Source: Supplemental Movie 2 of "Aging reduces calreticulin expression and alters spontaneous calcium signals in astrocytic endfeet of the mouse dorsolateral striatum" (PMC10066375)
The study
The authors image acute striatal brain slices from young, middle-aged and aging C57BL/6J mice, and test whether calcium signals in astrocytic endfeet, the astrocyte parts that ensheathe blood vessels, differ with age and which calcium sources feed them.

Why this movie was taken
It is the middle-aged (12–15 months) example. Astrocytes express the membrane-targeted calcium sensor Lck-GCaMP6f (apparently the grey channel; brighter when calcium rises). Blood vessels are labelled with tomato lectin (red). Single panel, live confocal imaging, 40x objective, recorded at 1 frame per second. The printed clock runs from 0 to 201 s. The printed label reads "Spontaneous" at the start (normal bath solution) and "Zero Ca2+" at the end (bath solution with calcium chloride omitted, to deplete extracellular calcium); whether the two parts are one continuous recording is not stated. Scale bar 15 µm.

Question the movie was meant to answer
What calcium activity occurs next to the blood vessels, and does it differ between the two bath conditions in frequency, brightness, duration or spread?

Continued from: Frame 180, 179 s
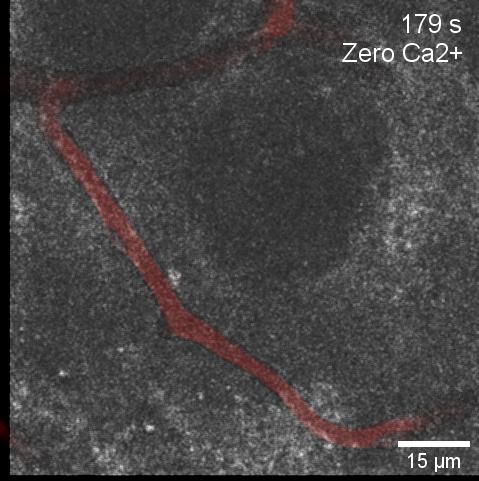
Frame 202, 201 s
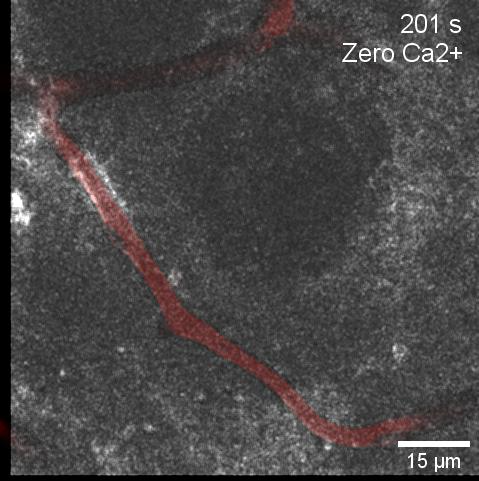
After about 25 s of near silence along the upper capillary, the endfoot sheath fires strongly again in zero-calcium bath. The parenchymal domain about 15 µm away and the neuropil beside the upper bend begin to rise at 199 s; the wall follows at 200 s, and by 201 s Lck-GCaMP6f lines both sides of roughly 17 µm of wall below the bend, with the bend itself alight. A dimmer stretch of wall separates the bend from the active sheath. The one-second lead fits spread from parenchyma to vessel, but no process visibly joins them, so a shared transmitter signal, spread within one astrocyte network or coincidence could also explain the clustering.

Such a bright, extended rise again favours release from internal stores, perhaps refilled during the pause. It is the fifth firing of the upper sheath in this bath, so events are not clearly rarer than in normal calcium; most have been briefer, dimmer or shorter in reach, which would fit entry supporting how fully stores refill. One field cannot establish that.

Separately, the spot beyond the axon bundle that fired at 149–166 s switches on again at 191 s, about 3 µm wide, and persists, staying local.

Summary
Astrocytes of the middle-aged striatum wrap this capillary in endfoot membrane whose calcium rises in separate domains, probably by release from internal stores alongside entry across the membrane. Lck-GCaMP6f showed three waves along the upper sheath in normal calcium. The first fired at 18–19 s where a bright parenchymal patch met the wall, spread to about 27 µm and cleared by 25 s. The second began below the upper bend at 69 s, ran both ways to just over 40 µm by 73 s and mostly cleared by 76–78 s. The third, at 81–86 s, was slower, and its lower stretch rose again in place at 89–96 s. Lower-bend, top-branch and upper-bend endfeet mostly kept their own timing; two of them held calcium raised for 20–30 s.

In zero-calcium bath, from 101 s and almost certainly a separate recording, the upper sheath still fired: briefly at 110–112 and 119–121 s after processes meeting the wall, as a wave at 150–159 s, locally at 171–174 s, and again from 200 s. The upper bend flared at 163–170 s. The lectin outline is a still layer, so vessel calibre cannot be judged.

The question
The movie answers partly. Beside the vessel, endfeet produce brief spots, sustained local rises, and travelling waves lining both sides of the wall. Frequency: upper-sheath events are not clearly rarer in zero calcium (five, against three waves and one re-firing in similar time). Spread and brightness: most are smaller. The 150–159 s wave reached about 25–28 µm, within the earlier range, and was roughly a fifth dimmer relative to rest; the others covered about 9–17 µm, the last cut off by the movie's end. Overall the sheath was active over about 6% of its length and time, against 14%. Duration: single waves last similarly, but the long plateaus at the upper bend (71–100 s) and beyond the lower bend (28–47 s) have no counterpart; the same sites then stay up about 8 s and 1–2 s. Stores probably suffice to start and carry endfoot waves, while entry may sustain plateaus and refill stores. One field, few events, the cut and possible residual calcium prevent a firm comparison; age cannot be judged.

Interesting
1. Astrocyte processes lit before the endfoot wall they meet: at 17–18 s, 107–110 s and 118–119 s, by one to three seconds. Calcium or IP3 may enter the endfoot along them. Confidence is moderate, because the same domain reached almost to the wall at 44 s without igniting it. Test: faster volume imaging of single sparsely labelled astrocytes, with IP3 uncaged in one process.

2. The wall just below the upper bend started the second and 150 s waves, and the third began within about 5 µm. It may hold denser IP3 receptors or store–membrane contacts. I am fairly confident of the repeated site, not its cause. Test: IP3-receptor staining of the same vessel, and recordings in IP3R2-knockout mice.

3. Plateaus vanish in zero calcium while waves persist, so sustained signals may need entry and waves may not. Confidence is low to moderate, from two sites only. Test: alternate normal and zero-calcium bath on the same endfeet, then deplete stores with a SERCA blocker.

